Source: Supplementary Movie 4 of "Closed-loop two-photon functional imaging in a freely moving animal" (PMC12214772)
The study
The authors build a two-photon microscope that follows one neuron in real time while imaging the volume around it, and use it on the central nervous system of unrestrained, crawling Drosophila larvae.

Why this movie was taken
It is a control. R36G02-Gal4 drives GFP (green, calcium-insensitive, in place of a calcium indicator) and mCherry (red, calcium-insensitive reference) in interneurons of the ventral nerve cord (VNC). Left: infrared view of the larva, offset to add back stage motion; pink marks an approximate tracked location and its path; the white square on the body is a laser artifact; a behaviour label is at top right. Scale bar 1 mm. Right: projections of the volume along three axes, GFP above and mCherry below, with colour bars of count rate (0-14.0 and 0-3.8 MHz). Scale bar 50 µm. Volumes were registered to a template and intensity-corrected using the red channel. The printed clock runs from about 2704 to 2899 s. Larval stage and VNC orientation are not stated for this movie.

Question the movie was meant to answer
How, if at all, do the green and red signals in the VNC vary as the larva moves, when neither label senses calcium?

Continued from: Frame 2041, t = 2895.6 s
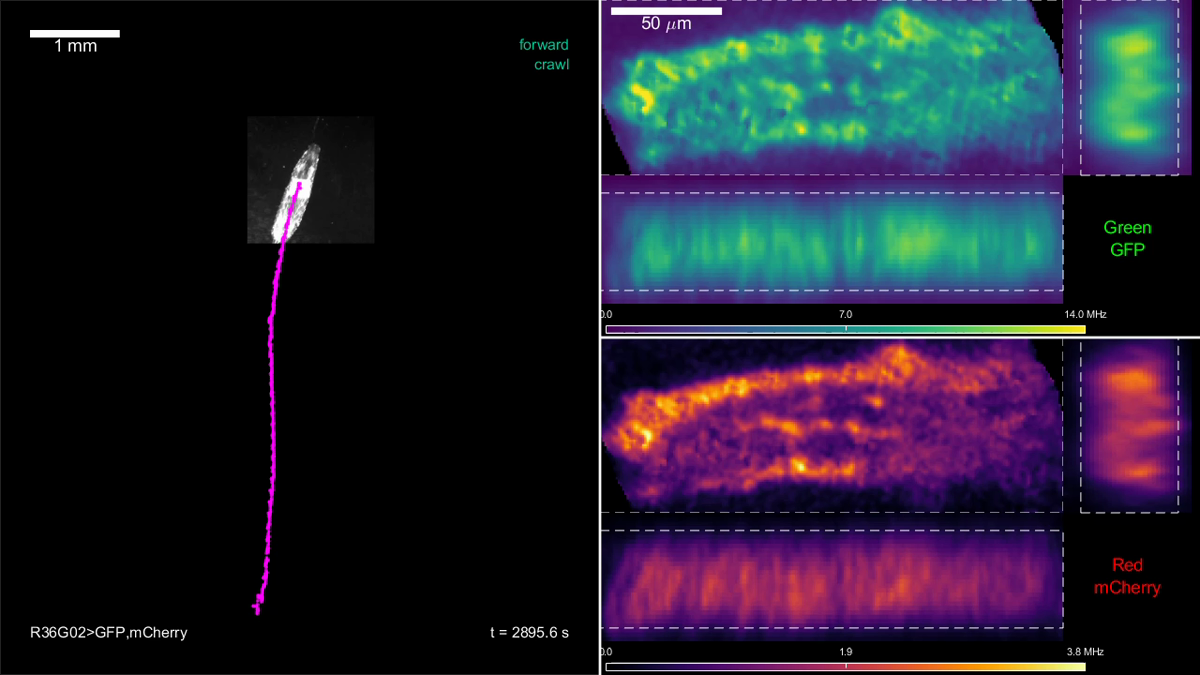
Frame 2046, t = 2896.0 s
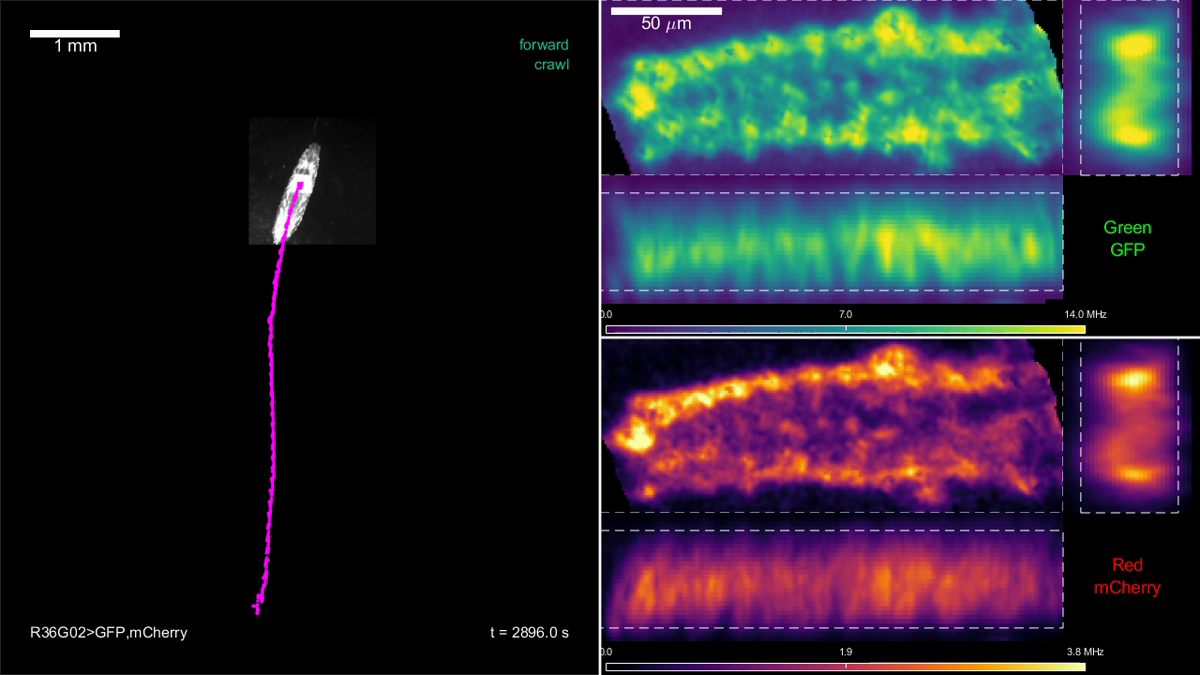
The labelled neurons regain their brightness and much of their segmental pattern within 0.4 s, while the larva's tracked region has moved by no more than a few hundredths of a millimetre. The landmark cluster becomes compact and bright again in both GFP and mCherry. The clusters ahead of it begin to emerge from the haze, and the inner of the two mid-cord bands disappears while the outer one breaks into separate clusters. End-on, the labelling returns to two clean lateral lobes.

Neurites cannot be rearranged this fast, so the cord has probably slowed or swung back enough for each volume to be scanned and registered better. Recovery can therefore begin before the step. It is only partial: the inner tail streak is patchy and the front still hazy, with tail, landmark and front all improved to a similar degree at this sampling.

mCherry in the tail tip and streak rebounds about twice as much as GFP, in proportion, so dividing by mCherry would again invent a posterior drop, within half a second of the false rise.

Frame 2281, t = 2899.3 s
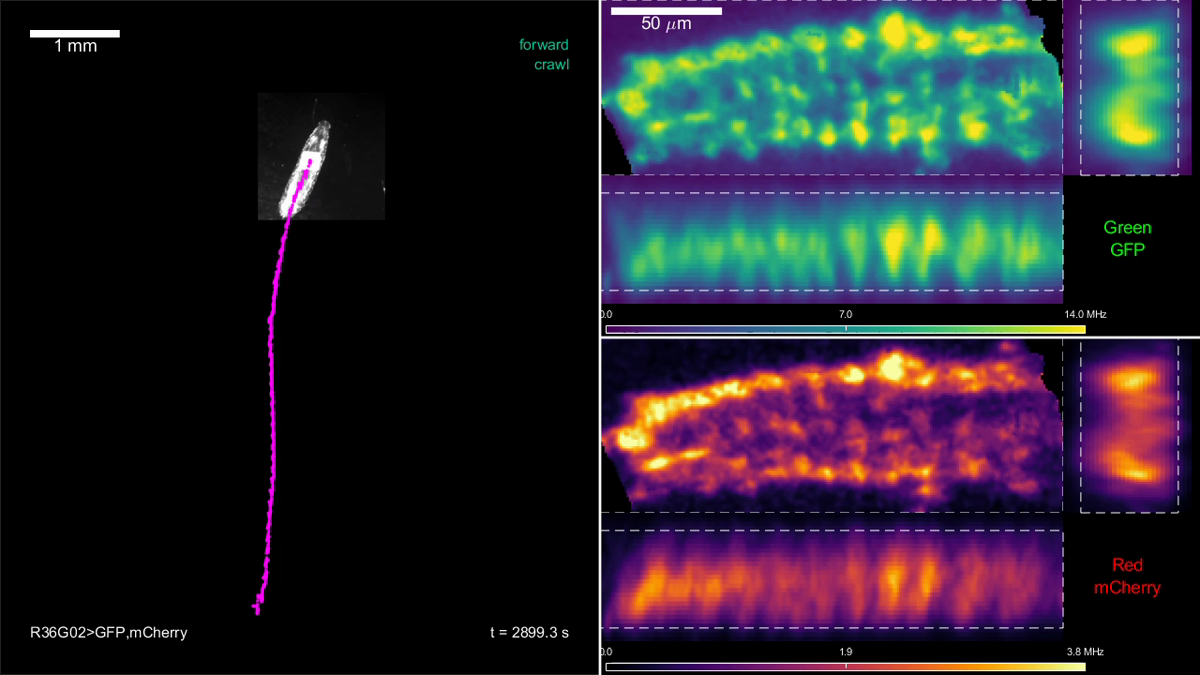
The larva crawls on briskly and turns, covering about 1.4 mm between 2896.0 and 2917.7 s in about nine strides of roughly 0.15 mm, one every 2.3–2.5 s. Its path curves to one side from about 2905 s and its head bends sharply near 2912 s. The last frame then shows the moment at 2899.3 s again, so the larva did not move back.

Up to about 2905 s the cord distorts once per stride, at 2897.8, 2900.3 and 2902.7 s, and recovers between: at 2899.3 s the inner tail streak is continuous and clearest in mCherry, the landmark cluster is bright and compact in both proteins, and the row opposite it resolves into segmental clusters in GFP. From about 2905 s recovery is incomplete. The landmark no longer stands out, and the pattern ahead of it stays hazy between strides, while the tail streak still comes and goes. The uncorrected recording shows the cord turning with the body and its two rows becoming more alike, so the cord has probably rolled into an orientation the template fits poorly.

Brief stride-linked swings and a slower, turn-linked mismatch therefore add together. The resting layout at 2899.3 s argues that the neurons and their proteins are intact and that the swings are mechanical and optical.

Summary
The ventral nerve cord, which drives the body-wall muscles, is itself carried and deformed by the crawling body. Over about 213 s (2704–2918 s; the last frame returns to 2899.3 s) the larva crawls forward about 6 mm in discrete strides. These come every 2.3 s at first, slow progressively to about 8 s by 2802–2825 s, nearly cease until 2866 s, and quicken again to 2.3–3 s from 2880 s, ending in a turn. Step length changes much less, from 0.13 mm to 0.08 mm and back to 0.15 mm, so speed is set mainly by the pause between strides, as reported in other larvae [PMC10409504].

The labelled interneurons keep one segmental layout, with two lateral bands, a bright landmark cluster and a tapered posterior tip, but lose and regain it about once per stride, nearly 50 times. In each cycle the inner tail streak vanishes, the tip shrinks and mid-cord clusters can merge into bands, while the larva is paused; the pattern recovers within about 1–2 s and a forward step follows or overlaps. The tail fails first and, in slower strides, the front 0.4–1 s later. Probably each contraction wave tilts and displaces the cord from the tail forward, faster than scanning and registration can follow. Contractions themselves were not resolved.

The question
The movie answers this largely. Both signals vary with every stride, although neither senses calcium, and they fall and recover together (2706.2→2707.3 s; 2895.6→2896.0 s). They stay nearly constant between strides and through the quiet stretch (2827–2863 s, apart from weak distortions at 2839 and 2849 s). Brightness at the end matches the start, arguing against bleaching or remodelling. The change is uneven: the tail streak loses about 40–45% of its mCherry but 15–25% of its GFP, so their ratio rises by roughly a third for under a second, while the mid-cord row and landmark change by only a few per cent. These are displayed values, described by the authors as already registered and intensity-corrected, so some artifact remains. Elsewhere it is small: at a typical place the ratio varied by 5–8%, against about 24% in the first minutes of the GCaMP movie with the same driver, a different larva with dimmer signal and hence more noise. Independent GFP controls found ratio fluctuations of about 20% [PMC10303936]. Per-neuron traces are needed for exact sizes.

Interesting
1. The cord is displaced from the tail forward once per stride. In the uncorrected recording its tail end swings sideways by about 6–9 µm before the larva steps. Posterior contraction, acting through nerves and attachments, could pull it. Confidence is high for stride coupling, fairly high for the order in slow strides, and low for the cause. Imaging segment boundaries alongside cord position, then cutting posterior nerves, would test it.

2. mCherry is relatively stronger at the tail, and GFP in the mid-cord row opposite the landmark. Expression timing, protein maturation, subcellular location or tissue scattering could explain this. The pattern persists, so confidence is fairly high that it is real in this recording, but low for any cause. Fixed, cleared cords and swapped fluorophores would separate biology from optics.

3. Steering seems to disturb the front of the cord for longer than a stride does. After the head bend at about 2803–2804.5 s clusters ahead of the landmark took about 3 s to recover, and during the turn after 2905 s they never fully did. The front body may roll the cord as it bends. Confidence is moderate, from two turns; measuring cord roll across many turns and strides would test it.

